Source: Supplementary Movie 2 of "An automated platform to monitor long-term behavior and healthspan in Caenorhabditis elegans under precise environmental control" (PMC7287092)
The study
The authors built an automated microfluidic system that houses single C. elegans in separate chambers under controlled temperature and food, and records their behaviour repeatedly from the L4 larval stage to the end of life.

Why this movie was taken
It is one of three example recordings (Movies 1-3), each of a different wild-type (N2) worm in the same condition. The worm sits in a circular chamber 1.5 mm in diameter, perfused with liquid containing E. coli HB101 as food and compound C22 to prevent viable progeny. It was kept at 20 °C and OD600 10 from L4 to Day 1 adult, then at 25 °C and OD600 5 from Day 2. Single panel, monochrome camera, red LED light; no fluorescent marker. The system takes 10 s videos at 14 fps twice an hour; this file is a compilation of recordings at successive ages, shown at twice the speed. The printed label gives the age (first L4, last Day 24 Adult). No scale bar.

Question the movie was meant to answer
How do the appearance and movement of one individual worm compare at different ages in this chamber?

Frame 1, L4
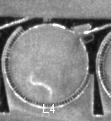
The system is one *C. elegans* hermaphrodite living alone in fluid, with bacteria as food. Its body is a flexible cuticle tube under internal pressure, lined by four quadrants of body-wall muscle. Motor neurons of the nerve cord excite muscle on one side while GABA neurons relax the other, and stretch feedback helps carry each bend along the body. The pharynx pumps in bacteria, the intestine stores fat and yolk, and the gonad is about to begin producing embryos, though C22 prevents viable progeny. The recordings follow this same animal to Day 24 of adulthood. They probe how growth, body appearance and movement change as post-mitotic muscle, neurons, gut and cuticle age; in other studies muscle declines and movement slows well before death.

At L4, the last larval stage, the worm is slender and small: against the 1.5 mm chamber its body measures roughly 0.7 mm, as expected before adult growth. It holds a smooth S, with opposite bends in its two halves, so muscle on opposite sides is probably contracted at different points along the body. Its unlabelled tissue scatters light strongly along the midbody and fades toward the tapered ends, so head and tail cannot be told apart. One still cannot show speed or whether it is swimming or crawling.

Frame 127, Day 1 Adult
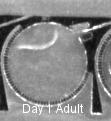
The worm has grown from larva to young adult between recordings, now measuring roughly 0.9 mm against about 0.7 mm and visibly thicker. Its somatic cells have nearly finished dividing, so this growth comes mostly from enlargement: the intestine and the syncytial epidermis probably expand and lay down adult cuticle, while the gonad fills with oocytes. The denser midbody, which scatters light more evenly, fits a stocked gut and gonad, though neither is resolved. The final molt falls in the unrecorded gap.

Within the L4 recording, the worm bends without travelling. Its midbody keeps much the same curve while the ends hook and straighten, and late on it draws into a tight, hooked C. This suggests local, mostly end-driven bending, perhaps dwelling while feeding, rather than sustained whole-body swimming. The adult now lies across another part of the chamber in one broad bend with a straighter half; with one posture so far, its vigour cannot be compared with the larva's.

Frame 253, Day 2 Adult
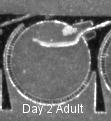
On Day 1 the adult's locomotor circuit is driving bends along the whole body. The worm goes from an arch to an S, to a deep U, and then to bends of the opposite sense, so dorsal and ventral muscle must be trading contraction and relaxation. Unlike the larva, it also travels, crossing to the side of the chamber near the channel and then moving along that wall. This looks like swimming, with bending waves pushing against the fluid, though the stroke rate cannot be read here.

By Day 2, now at 25 °C and half the food density, the worm is thicker, probably from continued tissue enlargement and a filling gonad. Its body is nearly straight, bending only near the channel mouth, where it may extend inside; overlap with the bright channel edge makes its length uncertain, at least about 1 mm. A new clump beside it could be bacteria or inviable eggs held together. One posture cannot show whether its vigour changed.

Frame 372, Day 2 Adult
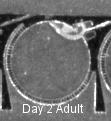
The Day 2 worm's motor circuit is driving large bends along most of the body while the animal stays at the channel mouth. One end remains close to the opening as the rest swings: the body hooks near the mouth, curves through its middle, bends the opposite way as the free end sweeps across the chamber, and finally curls tightly around the clump. Dorsal and ventral muscle must therefore still be exchanging contraction and relaxation strongly, with no obvious loss of bending range since Day 1, although these sparse samples cannot give stroke rate.

The worm travels less here than on Day 1. It may be dwelling where food collects, or be held partly by contact with the mouth or clump; unresolved head and pharynx leave feeding unproven. The clump barely shifts as the worm sweeps past, so it is probably stuck there. When the worm separates from the channel edge, it proves to lie mostly inside the chamber and measures roughly 1.1 mm, so the earlier apparent extension into the channel was largely overlap.

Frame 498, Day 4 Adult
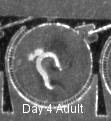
By Day 3 the worm probes or dwells at the channel mouth, with one end now clearly inside the opening while the rest of its body works in the chamber. The free part sweeps inward and back, then settles into a shallow S that barely changes between the last two Day 3 views. Its motor circuit and muscle still generate large bends, so this lull is more likely a behavioural pause than lost capacity. The worm may be sampling incoming food, but contact with the narrow mouth could also restrain it, and head and tail are not resolved.

On Day 4 the worm lies free near mid-chamber in a deep hook with a counter-bend at one end, so strong curvature persists. At roughly 1.2 mm, it has grown little, if at all, since Day 2. The clump, if it is the same one, was not permanently stuck: it lay across the chamber on Day 3 and now touches the worm, consistent with cohesive bacteria or inviable eggs moved by flow or the animal.

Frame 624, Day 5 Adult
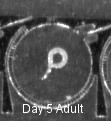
On Day 4 the worm is in a low-activity state. Its midbody holds the same bend against the clump while one end slowly swings outward, opening the hook, and the counter-bend at the other end relaxes. The muscles at the ends must be changing tension while the middle stays set, without a bending wave passing along the body. This fits dwelling or quiescence, which well-fed worms often show, but early decline or adhesion to the clump could look similar. Dark patches near both ends may be places where bacteria were eaten or swept away.

By Day 5 the worm has left that posture and closed into a tight loop, so muscle along one side can still shorten strongly over much of its length. One view cannot tell a brief coil from a held one. The thin, beaded extension is probably its tapered end, since loop plus extension measures roughly 1.1 mm, though attached debris is possible. The clump has gone, and a smaller one lies by the far wall.

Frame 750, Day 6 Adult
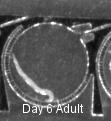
On Day 5 the worm's motor circuit is active again. The tight loop opens into an arch with hooked ends, then an S, then a nearly straight body. From there the bending shifts mainly into the half with the tapered end, which curls into a deep J on one side, then the other, and finishes curled in the same sense as the opening arch. This half reverses its bend at least eight times within the recording, so dorsal and ventral muscle still alternate strongly and repeatedly, and the coil was a brief posture. This return to vigour makes early decline less likely as the cause of the Day 4 stillness, and favours quiescence or contact with the clump. The worm mainly turns in place, with little net travel. The thin extension is confirmed as a tapered body end, as it stays part of the animal after uncoiling.

By Day 6 the worm lies beside the far wall, gently curved except for a sharp hook at one end. At roughly 1.2 mm it has not measurably grown since Day 4, suggesting that length has reached a plateau. It may be exploring the wall or resting against it; a single posture cannot separate these.

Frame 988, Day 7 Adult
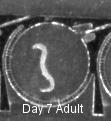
On Day 6 the worm is dwelling beside the wall, with movement concentrated at its ends. Its midbody keeps the same shallow curve while one end opens from a sharp hook to roughly a right angle and the other swings inward, then forms a small counter-bend. Local changes in muscle tension, without strong whole-body bending, would explain this. The worm does not travel along the wall, so resting or local sampling fits better than exploration.

By Day 7 it lies free in mid-chamber and goes from nearly straight to three alternating bends. Dorsal and ventral muscle must therefore still contract in opposition at different points along the body. The worm then largely holds this shape with only small changes at its ends, and it makes little net progress. This could be early decline in locomotor drive, but Day 5's recovery from stillness makes a behavioural pause equally plausible. Length remains about 1.2 mm, supporting the plateau.

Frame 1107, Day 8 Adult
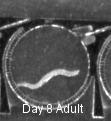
By Day 8 the worm switches from a held posture to active movement within a single recording. It first keeps a broad arch near the far side of the chamber, with one end at the wall and only the hooked end swinging slightly. Then the hook opens, the other end leaves the wall and bends the opposite way, and the body slides a short distance toward its thinner end, forming shallow alternating bends. Dorsal and ventral muscle must still contract in opposition along the body. The change takes at most a few seconds, so the stillness was a state the motor circuit could leave, which supports the behavioural-pause reading of Day 7. The final bends look gentler than on Day 5, which could be early decline or just slow movement.

If the thinner end is the tail, the slide was a reversal, but the head is not resolved. Bright beads along one side may be gut granules, eggs or cuticle folds. Length stays near 1.2 mm.

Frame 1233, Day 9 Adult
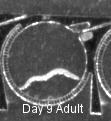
On Day 9 the worm is driving bends mainly in one half of its body. At first the bending involves most of its length, as a trough near the thinner end gives way to two shallow arches. After that, the thicker half largely holds one arch with its end beside the wall, while the thinner end swings away from the near wall, curls up, then swings back and reaches toward it. Muscles on opposite sides of this half must still be exchanging tension, but its bend reverses only about three times in the recording, against at least eight on Day 5, and the waves do not carry through the body strongly enough to move it.

In other studies, aging worms pass from normal movement to reduced movement and finally barely move [PMC5863043], so this slower, more local bending could be early decline; a dwelling state or contact with the wall would look similar.

A small notch that stays with the midbody is at the right place for the vulva, though a fold or attached egg is possible. Length stays near 1.2 mm. The worm looks brighter than on Day 8, but sharper focus may explain that.

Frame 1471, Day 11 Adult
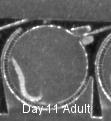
The worm has become almost still in two successive recordings. On Day 10 it holds a shallow S with one end curled into a tight hook, and on Day 11 a J beside the wall, with no clear change at the body or ends within either set of views. Even the local end movements seen on Day 9 are absent, which strengthens the case for declining locomotor drive. Quiescence could still explain it, since this worm has resumed moving after earlier pauses and brief movements could fall between these samples.

A pressurised, elastic body tends to straighten, so the curves probably reflect sustained muscle tone on their inner sides; stiffness or adhesion could also hold them. The new place and posture on Day 11 suggest it moved between recordings, though flow may have helped.

The faint whip-like tip on the hooked end fits a hermaphrodite's tail, but debris is possible. Length remains roughly 1.1–1.2 mm, so there is no clear shrinkage.

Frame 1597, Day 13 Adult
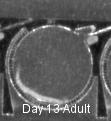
On Day 12 the worm's motor circuit is active again, so the stillness of Days 10 and 11 was not a permanent loss of movement; quiescence or intermittent drive now explains it better. The worm goes from nearly straight to a broad arc, then to shallow alternating bends, and partly flattens again. Dorsal and ventral muscle must still be trading tension along much of the body. The end beside the wall shifts only a little while the free half swings, and the worm makes almost no net progress. The bends are clearly gentler than on Day 5. Weaker neuromuscular output, stiffer tissue or simply slow, dwelling movement could each cause this.

By Day 13 the worm has moved against the wall and follows its curve. The wall may be guiding a relaxed body, though a single posture cannot exclude active bending. Its faint, thin exposed end fits a tail but may be out of focus, so its thinner look is not evidence of shrinkage; length remains roughly 1.2 mm.

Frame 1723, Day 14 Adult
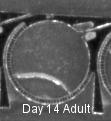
On Day 13 the worm is quiescent: its body holds the same wall-following curve throughout, and neither end makes the small movements seen on Day 9. With Days 10 and 11, that makes three still recordings out of the last four, so active bouts may be getting rarer. Resting against the wall could look the same, and one short recording per day is a thin sample.

By Day 14 the worm spans part of the chamber in a single broad arch that bows away from the nearest wall, with both ends close to the wall. Most of this arch cannot be moulded by the wall, so sustained muscle tone on its inner side or stiffer tissue probably holds it. The worm has probably moved itself since Day 13, although flow could have helped. One end narrows abruptly to a fine taper, which fits a tail. Bright patches along the body may be gut contents or surface reflections. At roughly 1.15–1.2 mm it shows no clear shrinkage.

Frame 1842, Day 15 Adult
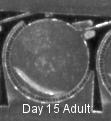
On Day 14 the worm is quiescent again: it holds the same arch throughout, and neither the blunt end nor the fine taper shifts. That makes four still recordings in the last five days, which adds to the case that active bouts are becoming rarer.

By Day 15 the curve has reversed. The tapered end points the same way as before, but the body now bows toward the wall and roughly follows it. The Day 14 arch was therefore probably not fixed by stiff tissue. Muscle tone more likely relaxed or shifted to the other side between recordings, although a stiff worm rolled over by flow would also show a mirrored bend.

The brightest patch again lies just before the body narrows, so it probably belongs to a lasting feature, perhaps posterior gut contents, rather than a chance reflection. The faint taper may be out of focus, so the roughly 1.1 mm length does not show shrinkage. Denser specks in the fluid could be bacterial clumps, but they do not prove reduced feeding.

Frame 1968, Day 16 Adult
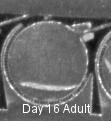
On Day 15 the worm makes no visible bend, the fifth such recording in six days, but it is not completely fixed: most of its body creeps slowly away from the wall by roughly 0.01 mm, with hardly any change of shape, during the later part of the recording. The specks in the fluid keep their places meanwhile, so they are probably settled or stuck bacterial clumps, and flow strong enough to shift them is an unlikely cause. A slow change in muscle tone, or the body sliding or rolling slightly against the wall, could each do this. Active bouts therefore look increasingly rare, although half-hourly sampling could miss brief ones.

By Day 16 the worm lies nearly straight across part of the chamber, with its tapered end at the wall. The Day 15 curve was thus not fixed by rigid tissue. Muscle tone has probably fallen or become more balanced between the two sides, letting internal pressure and cuticle elasticity straighten the body, though this could be one moment of active movement. The specks have cleared, so flow between recordings may have helped move the worm too. Length is roughly 1.1 mm, but overlap with the wall leaves any shrinkage uncertain.

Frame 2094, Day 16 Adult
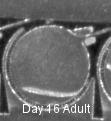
On Day 16 the worm first stays completely still, then abruptly tilts in about the last quarter of the recording. The end at the wall starts to move within half a second and goes on in uneven steps, sliding roughly 0.05 mm along the wall, away from the channel mouth, while the free end moves by less than 0.01 mm.

The body pivots with little change in shape, and no bend travels along it. The sudden, stepwise start, with no visible stir in the hazy fluid, fits a weak muscle contraction pushing against the wall, or a strained body slipping at its contact, better than steady flow or settling. Because a passive slip remains possible, the tilt is suggestive of life but does not prove it. A recording this quiet still adds to the evidence for declining locomotor drive, although quiescence remains possible, as after Days 10 and 11.

The free end now also looks pointed, perhaps from focus or a slight roll, so the earlier identification of the wall-side end as the tail is less secure.

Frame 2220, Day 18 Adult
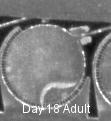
On Day 17 the worm is quiescent: its shallow, wall-facing curve and both ends hold still throughout, close to where they lay on Day 16. Its locomotor circuit is producing no visible bending, and locomotor drive looks very low across this stretch. The mottled haze now in the fluid also keeps its pattern, so it is probably settled bacteria, with little flow to disturb them.

By Day 18 the worm has changed posture between recordings, folding into a roughly right-angled bend that bows away from the near wall, the opposite way to Day 17. Muscle on the inner side has probably shortened strongly, so the worm was probably still alive during the stillness of Days 16 and 17 and still has contractile capacity. Flow pushing a limp body against the wall, perhaps after a roll, could also fold it, since both ends lie near the wall.

The visible length is only about 0.8 mm. One end runs into the chamber wall, where it cannot be followed, so part of the body may be hidden or tilted and this is not good evidence of shrinkage.

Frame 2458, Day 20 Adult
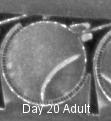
On Days 18 and 19 the worm is quiescent within each recording, holding a sharp bend with no visible end movements or travelling wave. Between them the fold tightens slightly and the free arm tilts toward the wall, so posture is still changing slowly. By Day 20 the body has opened into one broad arch, its free end swung well away from the lower wall while the other end stays at nearly the same wall contact. Muscle on the inner side has probably relaxed, letting pressure and cuticle elasticity straighten the body, with the contact acting as a pivot.

Visible length goes from roughly 0.8 mm on Day 18 and 0.85 mm on Day 19 to 1.1 mm on Day 20, so the shortening was not lasting. The body looks no thicker while short, which weakens the idea of a strong overall contraction and favours a tilted body or an end hidden at the wall, although a modest thickening would be hard to see. In other studies, worms dying of old age contract and later recover their length, but less than young adults do and not in every animal [PMC5863043], so neither the shortening nor the recovery proves life or death. Flow could also have swung the free end, so movement within a recording would be stronger evidence.

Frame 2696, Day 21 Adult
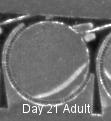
On Days 20 and 21 the worm is quiescent within each recording: the arch, and then the shallower curve that replaces it, hold still from body to ends, so the motor circuit produces no visible bending. Between recordings, though, the body's curve reverses from bowing away from the nearest wall to bowing gently toward it, with one end now close to the side wall and the other resting along the lower wall.

Muscle tone has probably eased on one side and perhaps shifted to the other. A passive body rolled over by flow would mirror its bend too, but a rigid roll alone would not readily make the curve shallower, so some straightening is likely. The hazy bacteria have mostly cleared except for a strip by the wall, so flow could have moved the worm. This change therefore still does not prove life.

Length stays near 1.15 mm, which supports the Day 18–19 shortening having been temporary or only apparent.

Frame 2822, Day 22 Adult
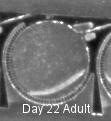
On Day 22 the worm is still throughout its recording: midbody and both ends keep the same shallow curve toward the wall, so its motor circuit produces no visible bending. Since Day 21 the body has turned by roughly 10° and its ends have shifted around the chamber wall, while the overall curve has changed little. This differs from the curve reversals before it, which called for a change in muscle tone or a roll. A nearly constant shape can be carried along passively, so flow or settling is a likely cause, though weak bending in the unrecorded gap remains possible.

Specks, probably settled bacteria, have returned and keep their pattern, so flow is weak during the recording but probably stirred the fluid between recordings. Food therefore probably still reaches the worm; whether it feeds is unresolved.

Length remains roughly 1.1 mm, with no clear shrinkage. Holding posture fits profound quiescence, but a recently dead worm, still supported by its cuticle, could look the same.

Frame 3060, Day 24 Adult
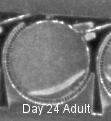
By Days 23 and 24 the worm no longer changes posture even between recordings: it keeps the same shallow curve and the same contacts beside the wall as on Day 22, with no bend or end movement within any recording. Earlier still recordings were separated by new postures, at least until Day 21, so this loss goes further. Its motor circuit and muscle have probably stopped working, and death around Day 22 or after is now the likeliest reading, though it could have come earlier. On plates at 25 °C, wild-type worms have lived about two weeks or less on average and at most about three [PMC4382338], although this chamber and food differ. Profound quiescence remains possible, since no touch test or pharyngeal pumping is visible.

The coarse bacterial specks have given way to a finer haze, so the fluid was probably stirred while the worm stayed put. That makes flow a less certain cause of the Day 22 turn, unless the body has since stuck. Cuticle probably holds its outline: length stays near 1.1 mm without obvious collapse. The tissue scatters about as much light as on Day 22 and stands out less only because the fluid is brighter, so no breakdown is visible.

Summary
A *C. elegans* moves when motor neurons contract body-wall muscle on one side and relax the other, bending a pressurised cuticle tube. This worm grew from roughly 0.7 mm at L4 to 0.9 mm on Day 1 and about 1.2 mm by Day 4, probably mostly by tissue enlargement, then stopped lengthening. At L4 it bent mainly at its ends. On Days 1–3 its motor circuit drove large bends, with clear travel on Day 1. Day 4 was nearly still, yet on Day 5 the worm uncoiled and bent strongly both ways, again and again. From Days 6 to 9 it alternated between held postures and gentler or local bending, with little travel. It was still on Days 10–11, then bent shallowly on Day 12, its last clear bending within a recording. From Day 13 it was almost motionless, apart from a tiny creep on Day 15 and an abrupt tilt on Day 16 that may have been a weak contraction, but its posture changed between recordings until about Day 21. On Days 22–24 it held one shape, so it had probably died.

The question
The movie answers this partly. Movement declines clearly: strong whole-body bending early (Days 1, 2 and 5), gentler or local bending in mid-life (Days 8, 9 and 12), and near stillness late (Day 13 onward). The more active half reversed its bend at least eight times in the Day 5 recording but about three times on Day 9. The decline is uneven, because activity returned after the pauses on Days 4 and 10–11. Appearance changes most from L4 to Day 4, as the slender larva becomes a longer, thicker adult. Later, posture goes from loops and S-bends (Day 5) to shallow curves (Days 16 and 24), without clear lasting shrinkage. Internal tissues are not resolved, brightness depends partly on focus, and one short recording per day cannot give the cause of decline or time of death.

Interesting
First, stillness was reversible on Days 4–5 and 10–12. Wild-type worms in liquid alternate swimming with quiescence lasting minutes [PMC2834598], and such states could mask early decline; I am fairly confident of the recovery, but not of its cause. Stimulating still worms with light or vibration, and imaging the sleep-promoting neuron RIS, would separate quiescence from incapacity.

Second, posture kept changing between recordings for about nine days after the last clear bending within one. Worms that barely move usually die within 1–3 days [PMC5863043], so this one may have kept rare contractions unusually long, as the Day 16 tilt hints, or flow may have moved it, alive or dead; confidence is moderate to low. Continuous imaging with muscle calcium reporters, and dead worms in the same flow as controls, would test this.

Third, visible length fell to roughly 0.8–0.85 mm on Days 18–19 and returned to 1.1 mm by Day 20. The body looked no thicker while short, so a tilted body or an end hidden at the wall is the likelier reading; temporary muscle contraction, perhaps linked to dying, is possible but less supported, and confidence is low. Higher-resolution length tracking with muscle calcium and gut death-fluorescence imaging could decide.

